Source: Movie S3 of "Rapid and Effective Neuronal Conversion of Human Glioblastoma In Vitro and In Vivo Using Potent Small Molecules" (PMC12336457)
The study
The authors treat human glioblastoma cells with YFSS, a cocktail of Y27632, Forskolin, SB431542 and SP600125 (acting on ROCK, cAMP, TGF-β and JNK signalling) in neural differentiation medium, and test whether the cells take on neuronal properties.

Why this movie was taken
It is a functional test of cultured U251 cells after 7 days in YFSS. Cells are loaded with Fluo-4 AM, a calcium dye (green, brighter when intracellular calcium rises), and potassium chloride (KCl) is used as a stimulus (25 mM in the methods, 10 mM in the figure legend). Single panel, fluorescence only. The methods give 90 s of recording, 200 ms exposure and 2 s between exposures; no clock is printed and the moment of KCl addition is not marked. Scale bar 100 µm.

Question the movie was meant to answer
Does intracellular calcium in the treated cells change around KCl stimulation, and if so, in which cells and with what time course?

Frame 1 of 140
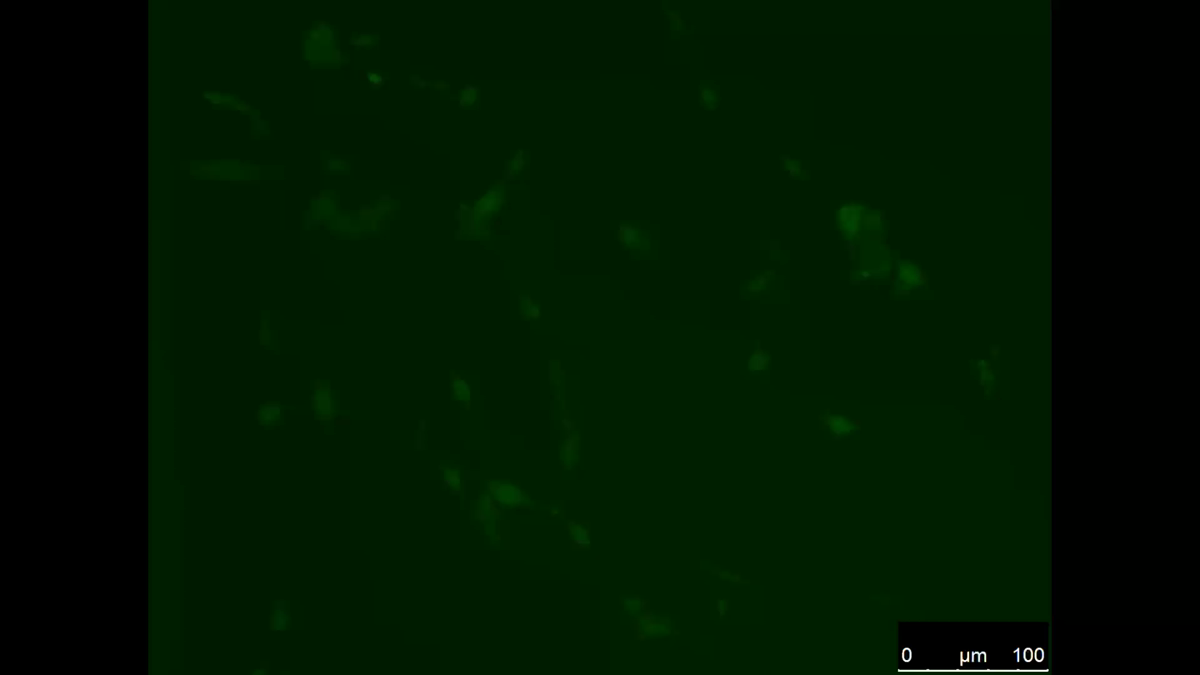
These are human glioblastoma cells, probably U251, after a week in a cocktail that inhibits ROCK, TGF-β receptor and JNK signalling while forskolin raises cAMP. The cells hold cytosolic calcium near 100 nM by pumping it out or into the ER, against millimolar calcium outside. Added KCl shrinks the potassium gradient and depolarises the membrane. In a neuron this opens voltage-gated calcium channels, calcium enters within seconds, and Fluo-4 brightens. The test is therefore whether treated cells have a working depolarisation-to-calcium pathway. A rise alone would not prove neuronal identity, since glioma cells can also carry such channels and can release stored calcium.

At the start the cells appear to be at rest: Fluo-4 is dim in nearly all of them, as expected if calcium is low, and no cell stands out as strongly active. The population is sparse, with compact somata, a few spindle-shaped cells with faint thin extensions, and a small cluster of somewhat brighter cells. Those differences may reflect dye loading or cell thickness as much as calcium, because Fluo-4 is not ratiometric. One frame cannot show whether KCl is already present, so this is only a provisional baseline against which each cell should be compared with itself.

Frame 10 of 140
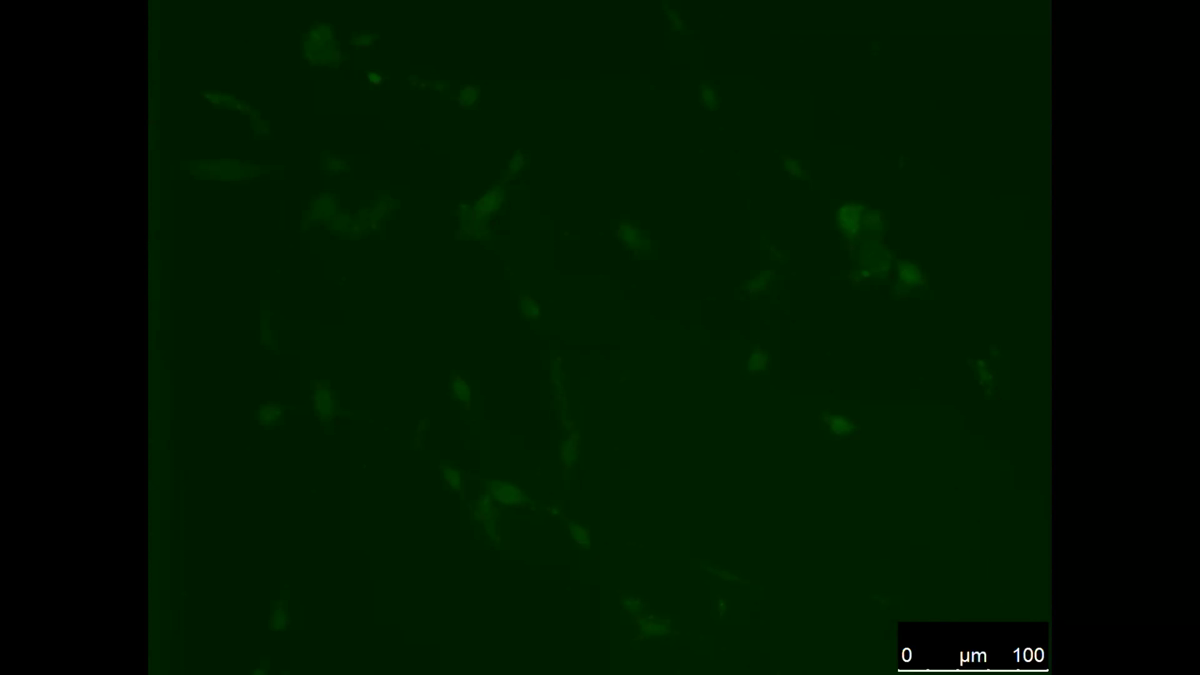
The cells probably remain at rest, with no visible calcium rise in any of them over these ten frames. Fluo-4 in each soma, in the thin extensions and in the brighter cluster stays near its starting level. Calcium leaking into the cytosol is therefore probably still balanced by pumping out and into the ER, and no cell shows a spontaneous transient or an oscillation in this short stretch. Some faint extensions between somata are slightly easier to make out, but this is probably video compression settling, because the somata they join do not brighten.

The brighter cells keep the same rank, which fits steady differences in dye loading or thickness better than ongoing calcium spikes, though a stably higher resting calcium is not excluded. The picture is so heavily compressed here that it barely updates from one exposure to the next, so this stillness excludes a large rise but not small or brief calcium flickers. It also does not tell us whether the cells can respond: KCl may not have reached them yet, or they may be unresponsive to it so far.

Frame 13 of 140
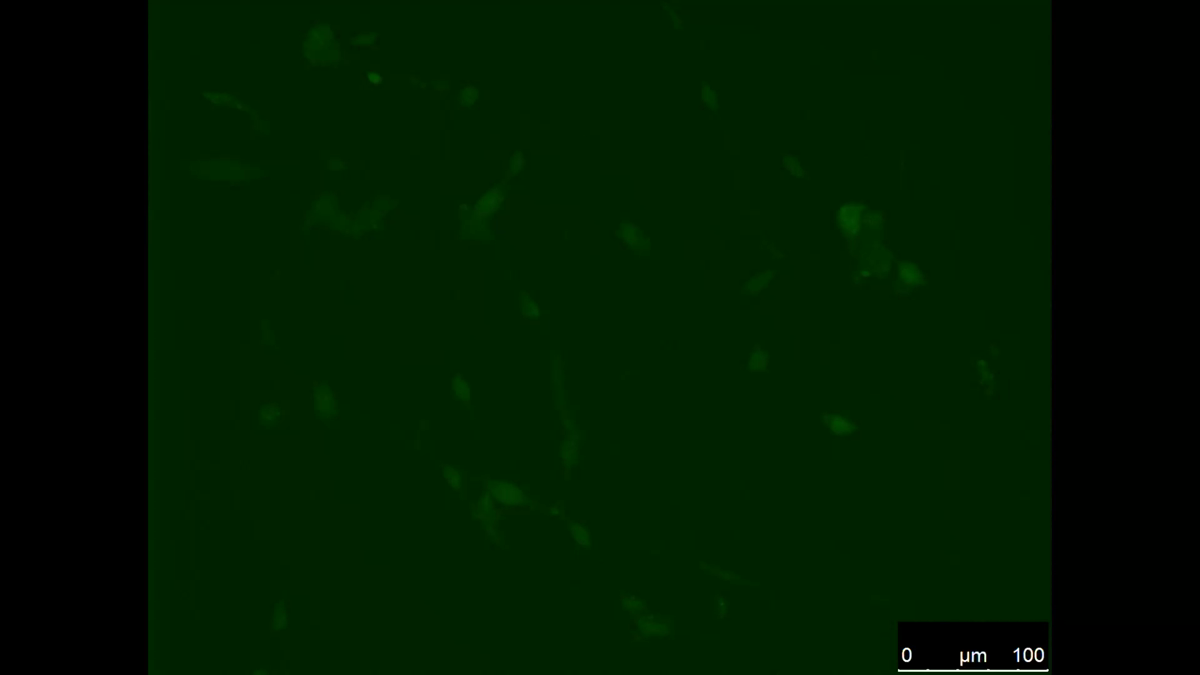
The cells stay at rest: no soma, extension or member of the brighter cluster shows a calcium rise over these three frames. Fluo-4 keeps its earlier rank from cell to cell, and the brightest somata neither flare nor fade. The cell-free medium between them looks very slightly lighter, but because this lift is field-wide and the somata do not gain on it, it is not evidence of calcium entry. Some thin extensions look fainter and others clearer, with no matching change in their somata, which again fits compression rather than local calcium signals.

Calcium entry and removal therefore probably remain in balance. Where depolarisation opens voltage-gated channels, as in neurons, calcium usually climbs within seconds and in many cells at once, and nothing like that has begun here. Either KCl has not arrived or these cells have not responded to it, and the frames cannot yet separate the two.

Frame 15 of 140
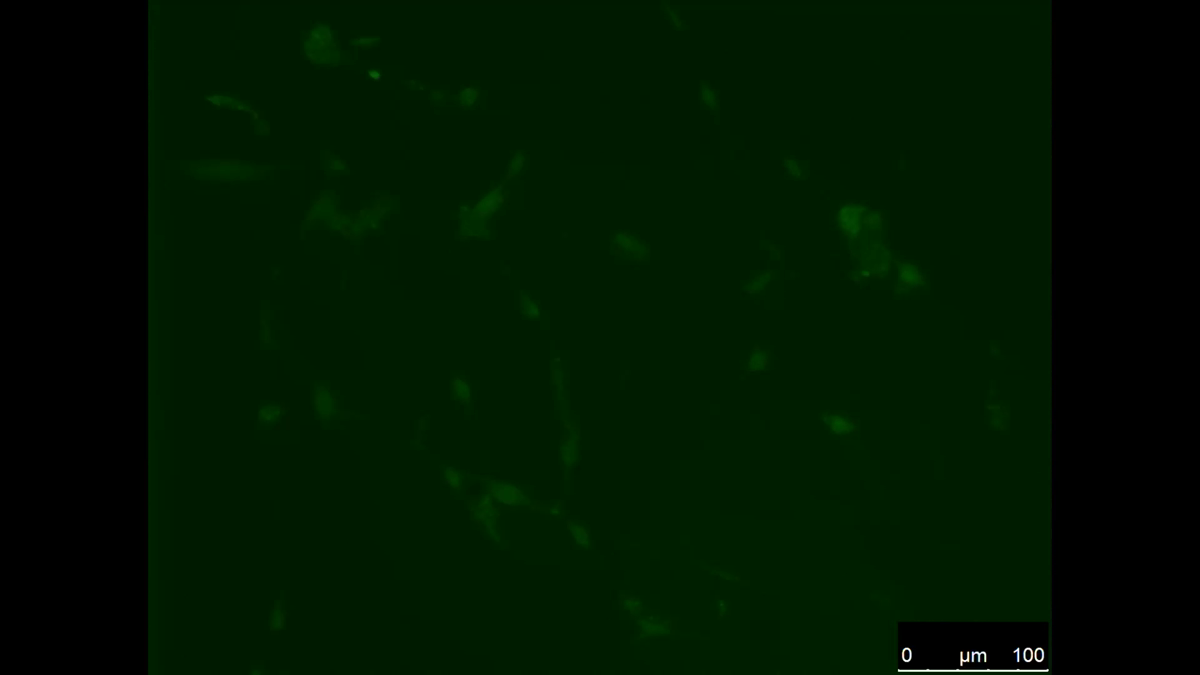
The cells still show no clear calcium rise, but something has probably disturbed the medium around them. A dim, probably loosely attached cell near the right edge of the field has shifted by roughly 25 µm, and a spindle-shaped soma near the middle and a few cells at the upper left have shifted slightly, while most somata stay in place. A glioma cell crawls micrometres per minute, so a jump this large within seconds is more likely passive, as if fluid flow tugged on weakly anchored cells. KCl being added could cause that flow, but so could any other disturbance of the dish, so this does not mark the stimulus.

Fluo-4 in some somata, including the cluster, stands out marginally better. That gain is close to the flicker and comes as the medium darkens again, so it is not yet evidence of calcium entry. If KCl has just arrived, depolarisation-driven entry should follow within seconds in cells with working voltage-gated channels.

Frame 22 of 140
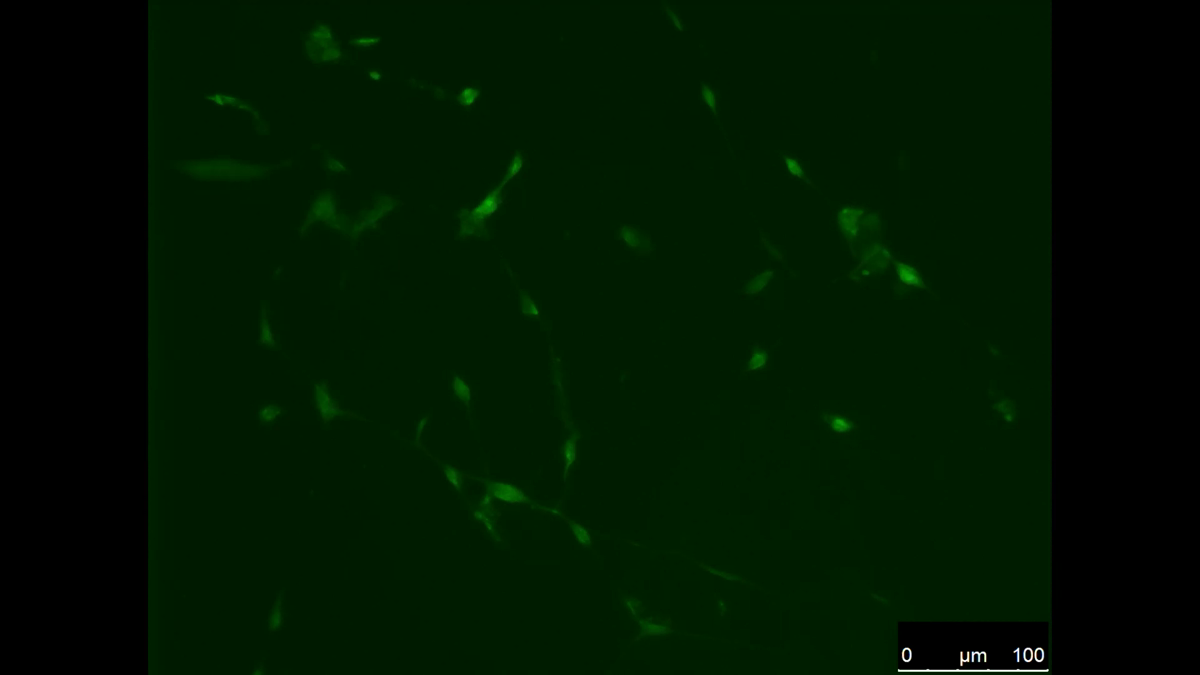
Many cells probably now have rising cytosolic calcium, the first candidate KCl response. Fluo-4 is unchanged at frame 16, steps up at frame 17 across the field, then keeps climbing through frame 22. The total signal of a cell roughly doubles or more in the elongated pair at upper centre and the cell beside the right-hand cluster, while the rounded clusters gain about 1.4 to 1.8 times. A near-synchronous start suits a shared stimulus opening voltage-gated channels better than independent spontaneous spikes. Store release could add to it, and channel differences could explain the uneven response.

The same cells also sharpen, so a small refocus probably came with the disturbance. Refocusing, however, mainly gathers a cell's light into a smaller spot; it should not double the total. The somata narrow only slightly while their summed Fluo-4 keeps growing, so calcium entry or release is the better explanation for most of the rise. The first step at frame 17 is the part that focus could most inflate. The brightest cell of the right-hand cluster takes only that step and then stays level, so its response is the least certain.

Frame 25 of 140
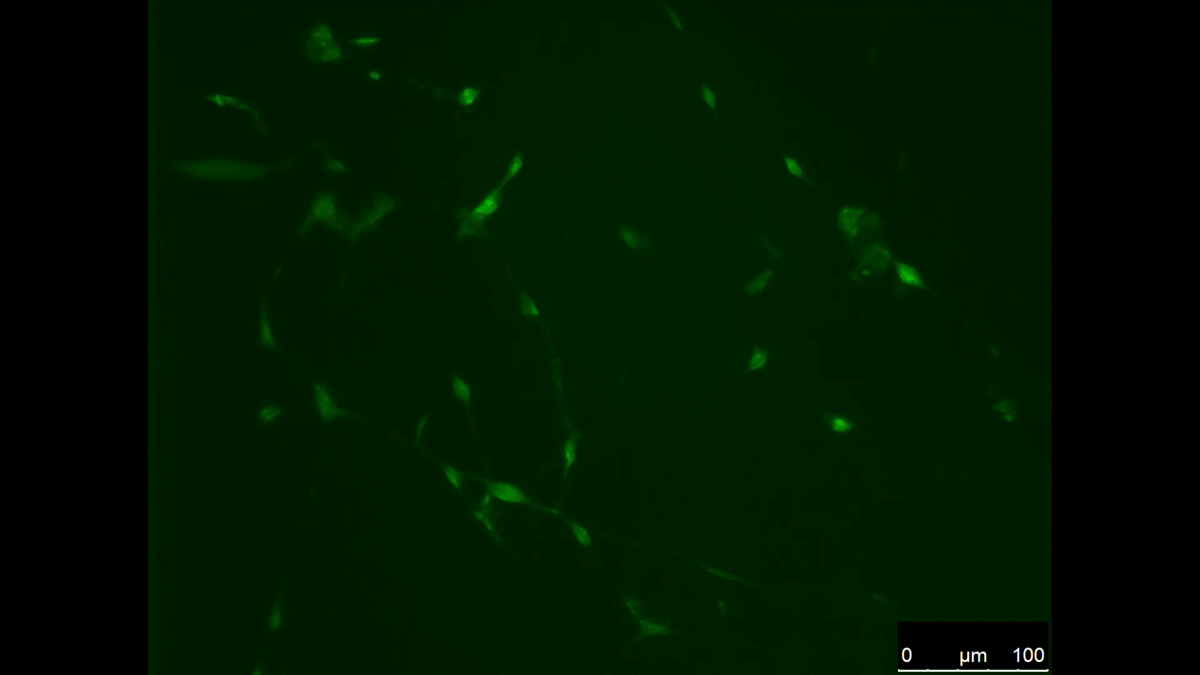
Calcium is probably still climbing in most cells. Fluo-4 gains a further 10 to 25% in the elongated pair at upper centre, the spindle-shaped cell beside the right-hand cluster, the isolated soma on the right and the somata of the central chain. The two spindle-shaped cells at upper right have already stopped rising, and the brightest cell of the right-hand cluster stays level. The slight lift in the cell-free medium is not counted in these gains and does not mean calcium entry.

Entry through open channels, perhaps with store release, therefore still outpaces removal by membrane and ER pumps in most cells, while in the upper-right cells the two may already be in balance. Such differences in when a cell levels off would follow from different channels, pumps or degrees of depolarisation. The interval is short: if the 140 frames span the 90 s recording, three frames are about 2 s, roughly one exposure, so this is one further step of the climb.

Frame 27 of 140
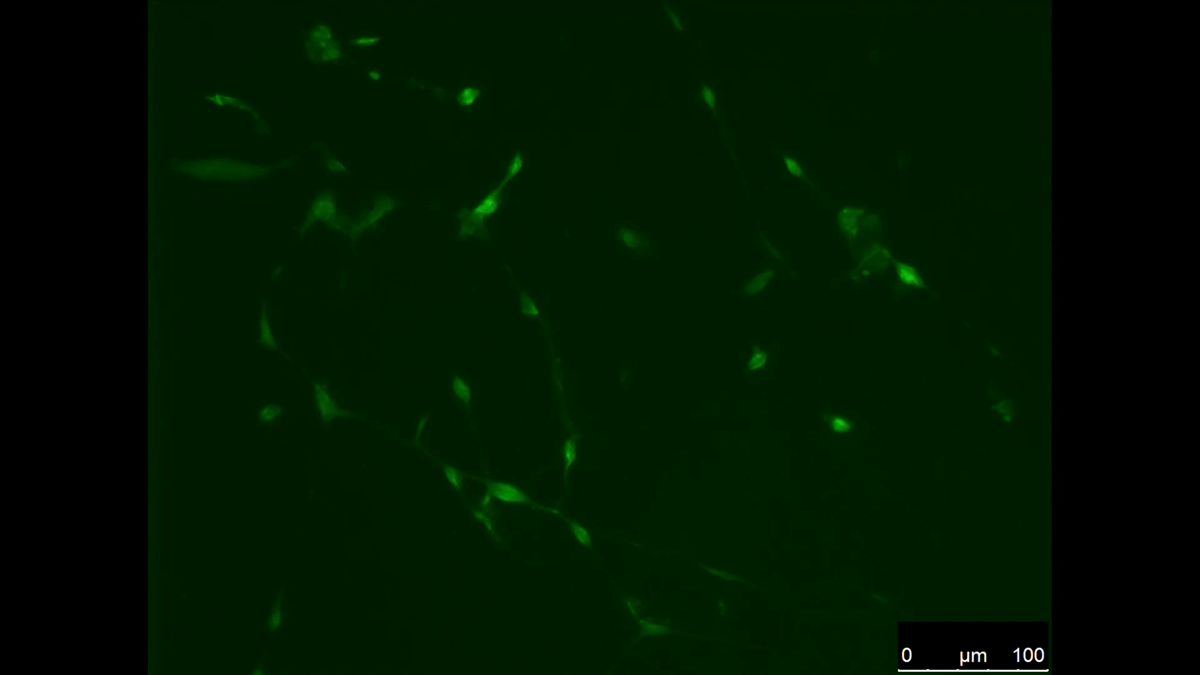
Calcium probably continues to rise in most cells. Fluo-4 steps up by another 10 to 15% in the elongated pair at upper centre, the cell beside the right-hand cluster, the isolated soma below it and the central chain, although only one new exposure has been added. The lower of the two upper-right spindle cells is almost level and the brightest cluster cell does not gain. Entry or release therefore still exceeds pumping in most of the population.

The upper spindle-shaped cell right of centre shows a thin extension more clearly, running some 60 to 70 µm toward a faint elongated cell. It was already faintly traceable at frames 17 and 22, and neurites and glioma protrusions grow micrometres per minute at most, so it has not just formed. Its Fluo-4 contrast about doubles while its soma gains about a tenth, so calcium may be rising along the process too, although a compression refresh could help to reveal it. Its shape is neurite-like, but glioma cells also make long, thin protrusions.

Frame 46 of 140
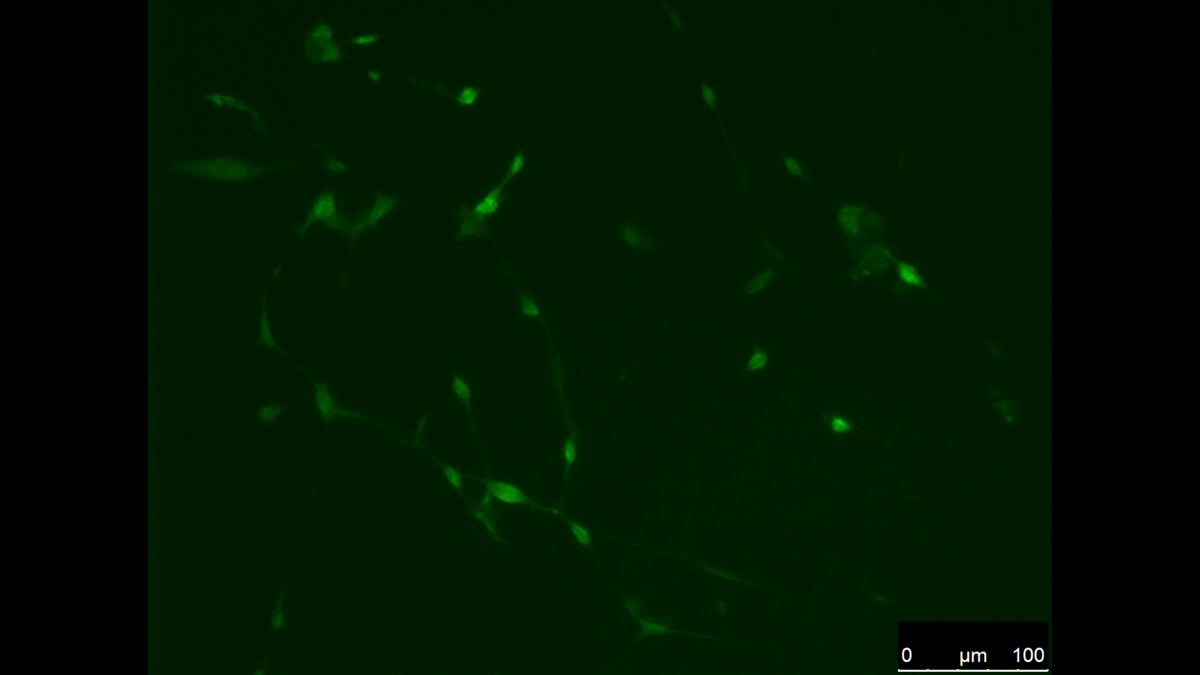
The cells complete their rise and begin to recover: calcium probably peaks in most of them near frame 35, then starts to fall as pumping into the ER and out of the cell overtakes entry. At the peak, Fluo-4 is about five times its starting level in the elongated pair at upper centre and the cell beside the right-hand cluster, and three to four times in much of the central chain. On a 90 s scale the climb from frame 17 to this peak took about 12 s, which is slow for a single burst of channel opening and suits sustained depolarisation, perhaps with store release.

The turn comes at different times. The lower upper-right spindle cell peaked near frame 27 and has lost almost half its signal by frame 46. The elongated pair and the cell beside the cluster have lost about a sixth, the central chain about a tenth, and the branched pair at upper left peaks only near frame 42. Uniform bleaching would dim all cells together, so voltage-gated channels inactivating, and pumps catching up, at different rates is more likely. No cell spikes or oscillates.

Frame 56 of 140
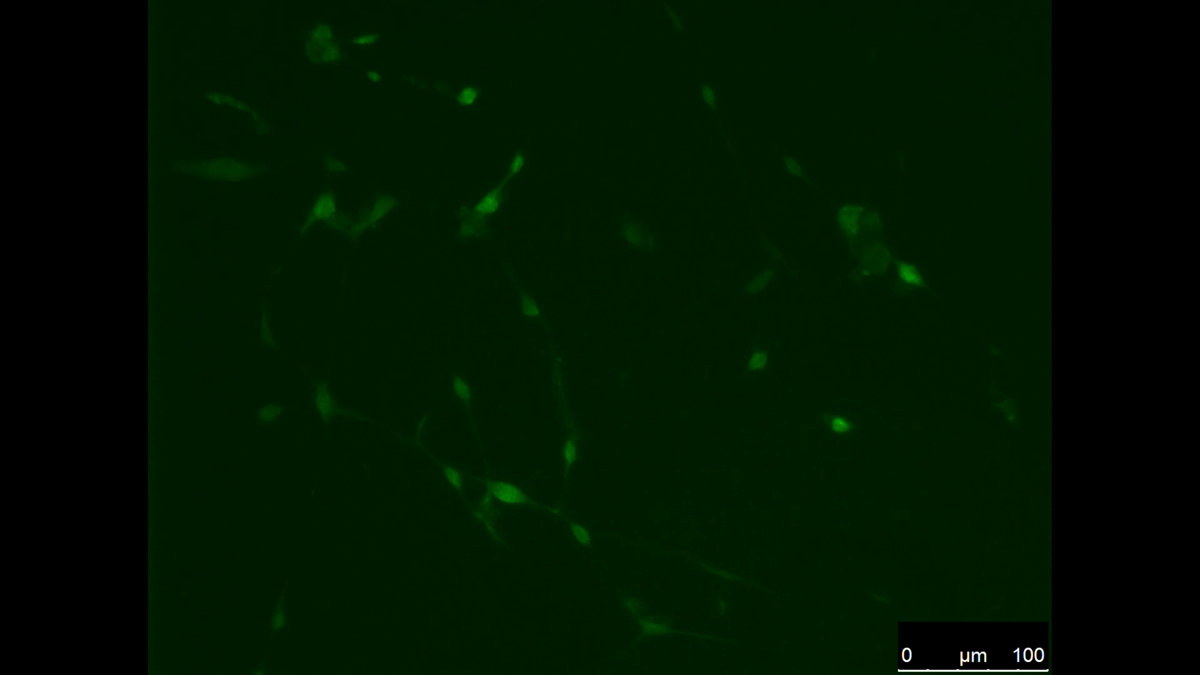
The decline is now general, probably because pumps into the ER and out of the cell outpace calcium entry in nearly every cell. Fluo-4 falls by roughly a third in the elongated pair at upper centre and the cell beside the right-hand cluster, by about a fifth in the isolated soma below and the main soma of the central chain, and by almost half in the lower upper-right spindle cell, which was already well into its decline. A thin spindle cell at left loses more than half, while the branched pair at upper left, the last to peak, loses less than a fifth. The brightest cell of the right-hand cluster barely changes. Voltage-gated channels that inactivate under sustained depolarisation could give such a smooth, uneven recovery.

Thin extensions fade too, but the somata keep nearly the same width while their total Fluo-4 drops, so loss of focus is not the main cause. Bleaching that spares the cluster cell but removes a third of its neighbour's signal is also unlikely. On a 90 s scale this took about 6 s, with no new spike or oscillation.

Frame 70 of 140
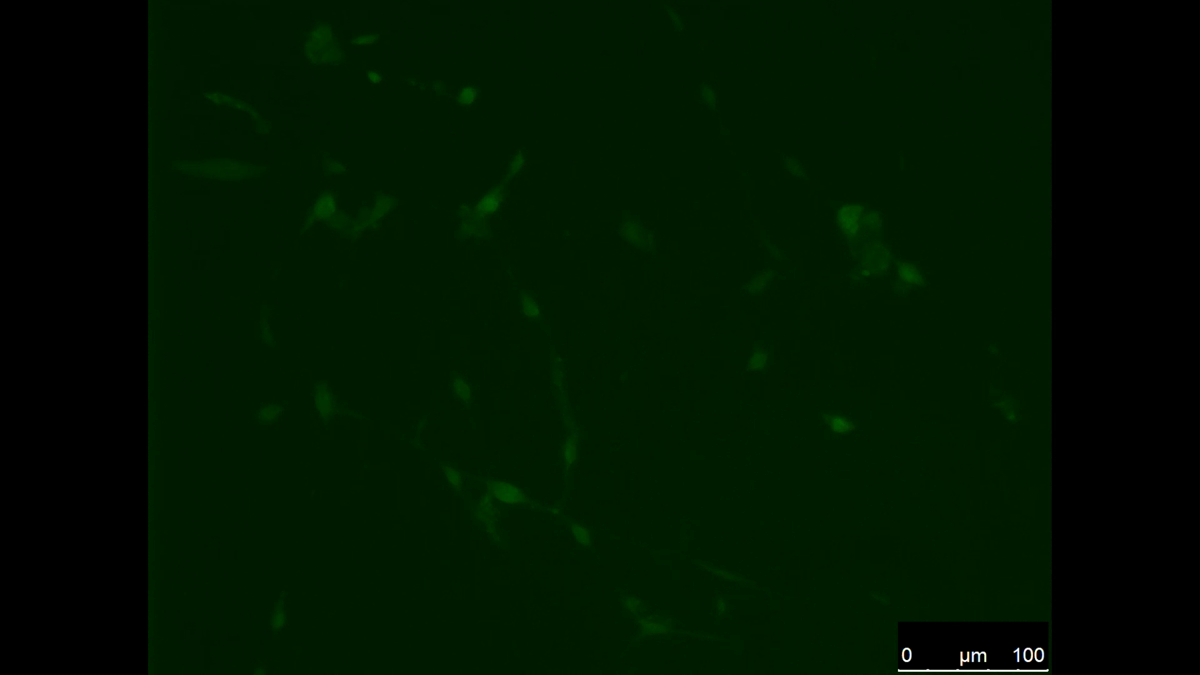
Calcium is probably still being cleared, and many cells are approaching the level they started from. Fluo-4 drops steadily in the cell beside the right-hand cluster, the isolated soma below it and the elongated pair at upper centre, while the upper-right spindle cells are already slightly below their starting level. The branched pair at upper left lags, still at about twice its start. The brightest soma in the right-hand cluster changes little and now outshines its formerly brighter neighbour. A gradual fall without new spikes would fit pumping into the ER and out of the cell exceeding entry as voltage-gated channels inactivate.

The cells that gained most earlier are broadly those losing most now, as expected of a calcium transient. The somata soften a little and thin extensions fade, but the summed Fluo-4 of most flat cells falls by about a third to a half while their width grows by a tenth or less, so defocus contributes little. Bleaching may add to the loss but should not spare the cluster. If the movie spans 90 s, this took about 9 s.

